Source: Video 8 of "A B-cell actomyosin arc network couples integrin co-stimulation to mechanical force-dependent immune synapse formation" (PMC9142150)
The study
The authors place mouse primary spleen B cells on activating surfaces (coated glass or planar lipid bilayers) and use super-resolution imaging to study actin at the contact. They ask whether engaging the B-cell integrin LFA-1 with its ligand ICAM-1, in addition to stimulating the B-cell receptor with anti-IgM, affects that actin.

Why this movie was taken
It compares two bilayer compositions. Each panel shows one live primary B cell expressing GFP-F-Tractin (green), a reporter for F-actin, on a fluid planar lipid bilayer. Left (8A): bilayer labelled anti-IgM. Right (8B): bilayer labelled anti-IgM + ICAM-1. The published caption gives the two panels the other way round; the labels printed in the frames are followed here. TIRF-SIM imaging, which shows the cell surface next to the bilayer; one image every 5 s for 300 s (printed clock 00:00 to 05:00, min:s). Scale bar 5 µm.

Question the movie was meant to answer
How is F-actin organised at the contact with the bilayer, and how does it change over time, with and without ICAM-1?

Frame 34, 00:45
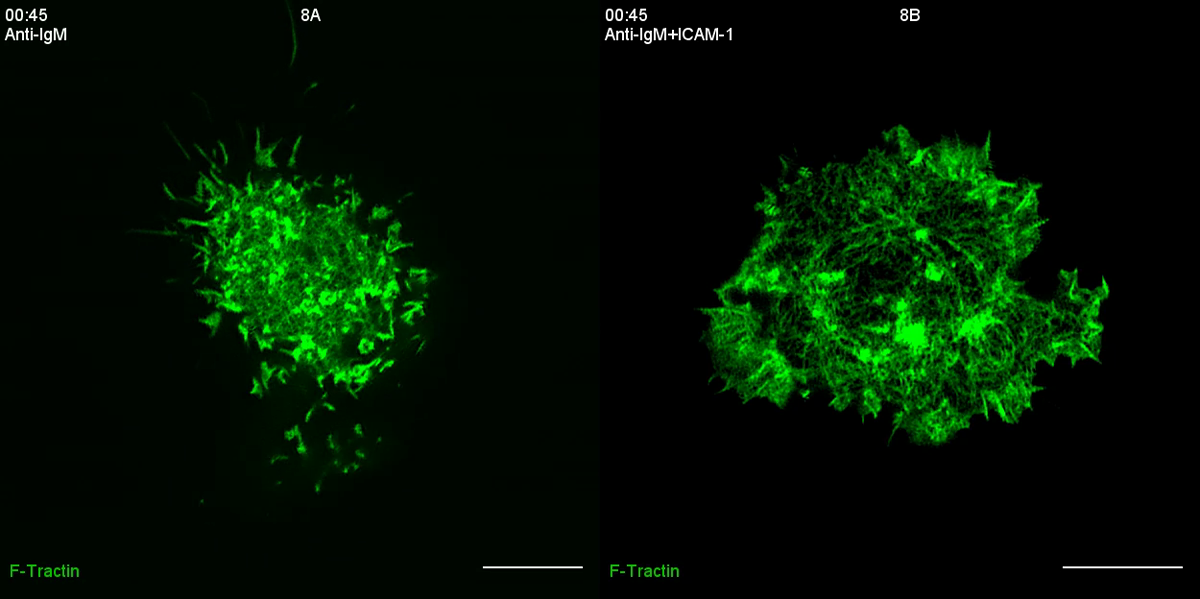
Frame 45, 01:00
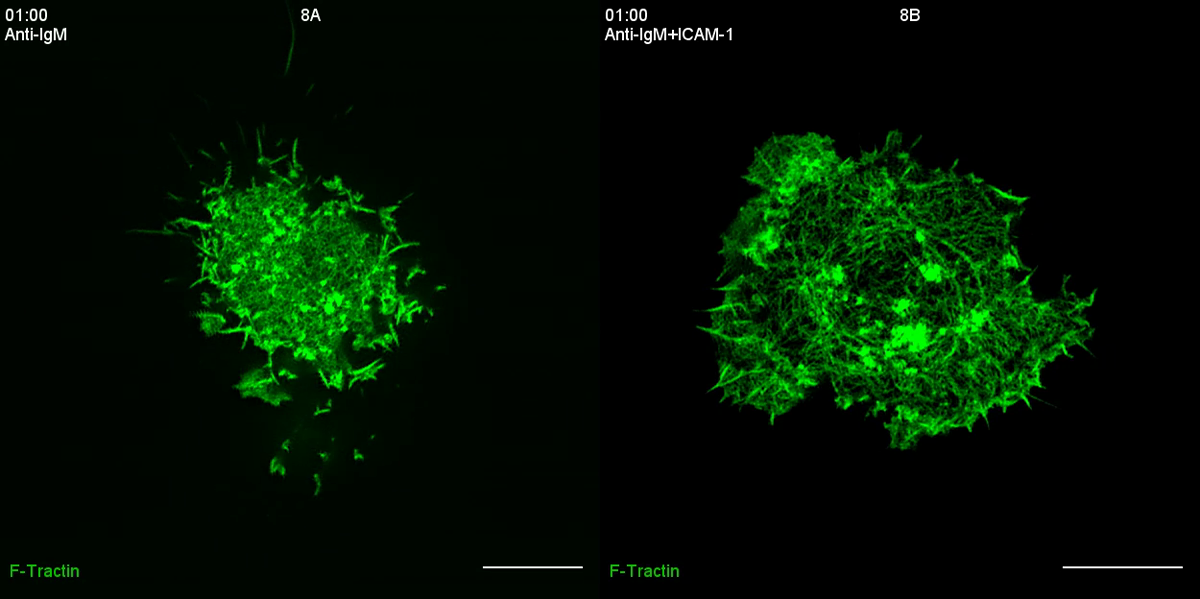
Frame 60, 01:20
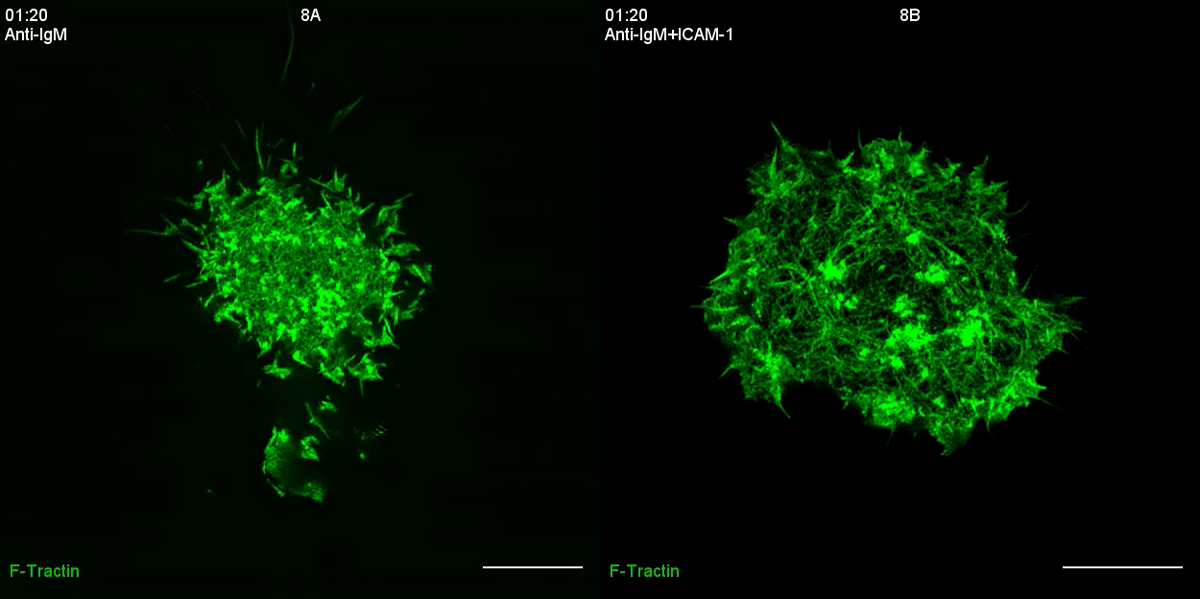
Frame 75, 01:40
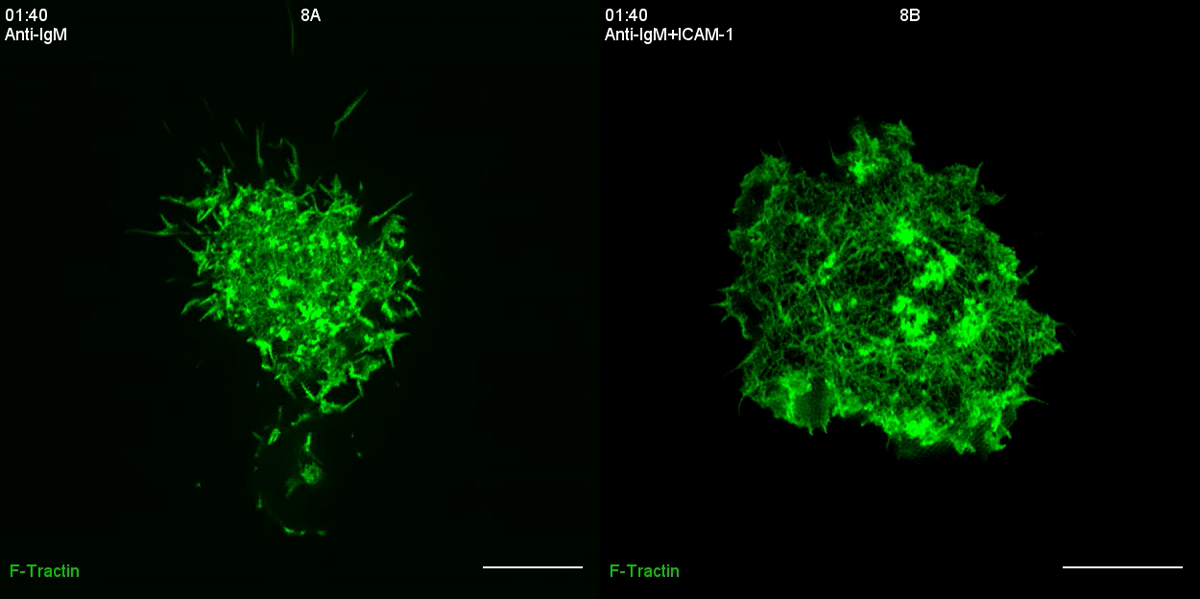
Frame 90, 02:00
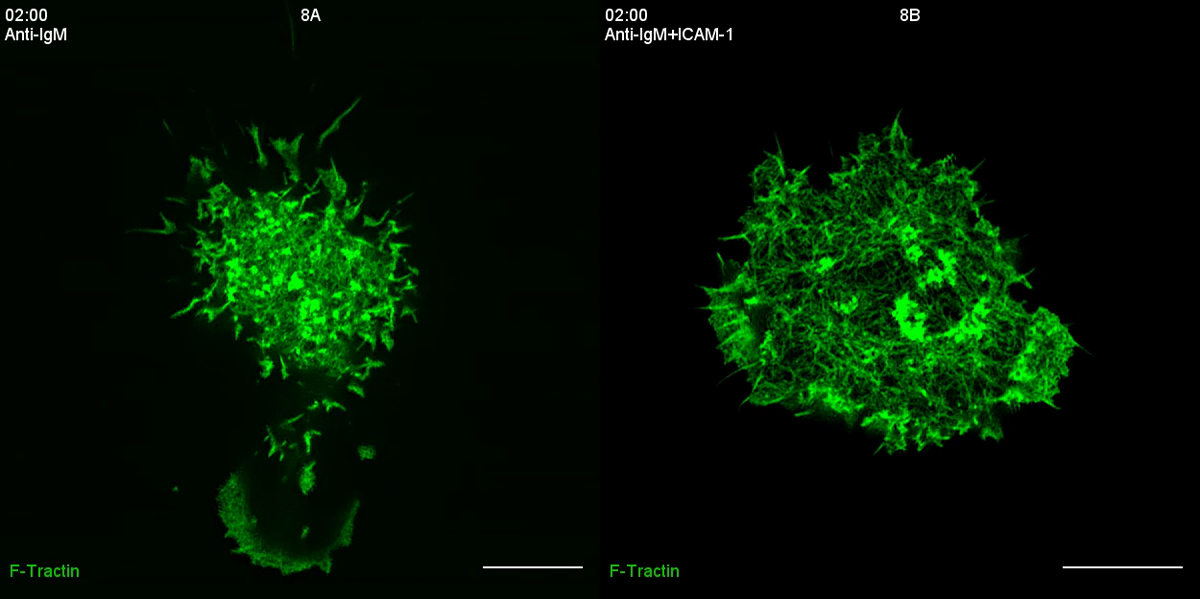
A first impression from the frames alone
Interior foci reuse a fixed set of sites for minutes while the actin network flows past. The notes describe foci turning over almost in place. Across the whole movie, the same few positions are used repeatedly. An upper focus sits at nearly the same spot at 00:45, 01:25, 01:40, 02:25, 03:40, 04:25 and 05:00. A central one does so from 00:45 to 05:00. A right-hand one persists from 00:45 to about 04:25 before dispersing, and a left one from 00:50 to about 03:25, dissolving around 01:40 and rebuilding there. By eye in the fixed close-up, each site stays within a fraction of a micrometre to about 0.7 µm, although the foci grow, split, dim and rebuild and the margin is completely reshaped. A fluid bilayer should offer no fixed lateral anchor, so something must hold these sites: bilayer defects with immobile ligand, organelles or the nucleus pressing on the membrane, stable integrin or BCR clusters, or membrane invaginations. This looks like site memory, not random nucleation.

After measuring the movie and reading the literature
Actin clumps stay put for minutes in B cells
In one B cell resting on a fluid membrane with antigen and an adhesion molecule, a few bright actin clumps near the quiet centre stay in roughly the same place for one to several minutes; most persist and dim rather than clearly vanish and return, and the actin right around the steadiest ones hardly flows.

The reader proposed that actin foci in a B cell on an anti-IgM + ICAM-1 bilayer reuse fixed sites for minutes while the network flows past. Two parts did not hold up: re-use of emptied sites is not significant in this cell, and the steadiest foci sit where there is almost no flow. The part that holds is persistence, in one cell.

Focus maps two to four minutes apart overlap about 0.3-0.4, against 0.06-0.17 by chance. Seven of 47 tracks last 55-220 s with less than 0.5 µm rms wander; the median is only 15 s. Three other cells, all on glass, also persist above chance; the anti-IgM-only bilayer cell is near chance with one detector but not with another.

Mostly this is survival. The central focus is dim but present during its gap. The left and upper foci nearly dissolve and rebuild nearby. Counting every new focus after a quiet gap, 4 of 20 fall on old sites, expected 1.9 ± 1.3.

Inward flow is about 0.7 µm/min in the outer zone and 0.03 at the centre, so the central foci need no strong anchor. Outer foci drift in mixed directions, unexplained by stagnation.

Stalled antigen is the likeliest partner, at about 40%, but it was never imaged here. Elsewhere on the same kind of bilayer, antigen aggregates barely move for two minutes (one cell), and antigen covers about 10% of large actin foci against 3% by chance (one region). That leaves most focus area without antigen, and the paper's fixed bilayer cells show actin cleared over central antigen. Bilayer defects, integrin adhesions and organelles stay open.

The paper uses this movie for arcs; the passages and figures I opened do not analyse foci in ICAM-1 cells, although an A20 kymograph shows near-vertical streaks. Stable central foci on bilayers are published for germinal-centre B cells; naive-type foci are reported as short-lived or inward-moving. This is a new case of a known kind.

The remaining lead is a glass + ICAM-1 cell where 39 of 78 new foci reappeared on recent sites, expected 6.8. Re-used sites were brighter than random quiet sites during the gap, so flicker contributes; under stricter gaps 8 of 22 remain, expected 1.4. It is one cell, and its difference from the bilayer cell depends on the threshold. Actin imaged with antigen and LFA-1 on both substrates, in many cells, would decide.

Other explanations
1. Slow turnover of ordinary branched-actin foci in a region without flow, with no anchor, about 20%. For: re-use in 8B is not significant, faint remnants remain in gaps. Against: long-lag overlap far above the rotation control.
2. Bilayer defects with immobile ligand, about 13%. For: 8B foci hold in the laboratory frame; strongest re-use is on glass. Against: FRAP of 4 µm spots recovered within 60 s in Methods, for bilayers generally; foci shift up to about 1 µm. Ligand not imaged, not excluded.
3. Stable integrin or podosome-like adhesion, about 12%. For: persistence with ICAM-1 and little in 8A. Against: 1B lacks ICAM-1 and persists above chance; LFA-1 not imaged; one cell each.
4. Cell-fixed structure or membrane invagination, about 12%. For: 2B sites stay with the cell image over about 0.8 µm of drift; stage drift and crawling cannot be separated. Not testable.
5. Artefact (repeats, saturation, drift, SIM pattern), about 3%. Against: repeats removed, local-background detector, foci change shape image by image.

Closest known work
Nearest: PMC8236648 (opened passages). Germinal-centre B cells on antigen bilayers form F-actin foci that centralise and are detected up to 20 min in about 70% of wild-type cells, WASp-dependent, at protrusions bearing signalling clusters. Same: long-lived central foci on a fluid bilayer, linked to receptor clusters. Differs: germinal-centre cells, no site re-use or flow test. Left as new: persistence in a primary spleen B cell with ICAM-1, measured against flow, in one cell.
PMC6917489, Roper et al. (opened): Arp2/3 foci in primary mouse B cells on membrane sheets, most under 5 s, transiently at antigen; dense foci surround lifted antigen. Differs: short lifetimes, no integrin ligand.
PMC10715734 (opened passages): spleen B cells on antigen bilayers make inner F-actin foci around an actin-poor centre that move inward, N-WASP-dependent. Differs: moving, not fixed.
PMC5316839 (abstract only): Arp2/3 actin patterns in HeLa. PMC6591008 (abstract only): Arp2/3-driven receptor-cluster coalescence.

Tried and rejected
Outline registration of 8B removed persistence beyond about 90 s (0.14 against 0.14 at 120 s). I rejected it because it follows the ruffling margin, but it means the foci are fixed relative to the laboratory frame, not the cell outline. 2B was first measured in a misplaced disc, then without drift correction, which gave chance overlap by 180 s; replaced by the registered version. The loose 2B re-use count (92 of 134) includes threshold flicker and was replaced. A uniform-placement null in 8B gave 12 of 30 against 7.8, 6 of 22 against 5.0 and 2 of 17 against 2.6. Looser 5A and 1B counts were positive (23 of 47 against 7.5; 32 of 70 against 11.5) but did not hold up well with strict gaps. The Video 10 touching test (67% against 30%) was too loose, its whole-field correlation (mean 0.15) uninformative, and de-duplication left 96 time points where 81 are expected. A Video 9 script failed; 1A ran out of memory.

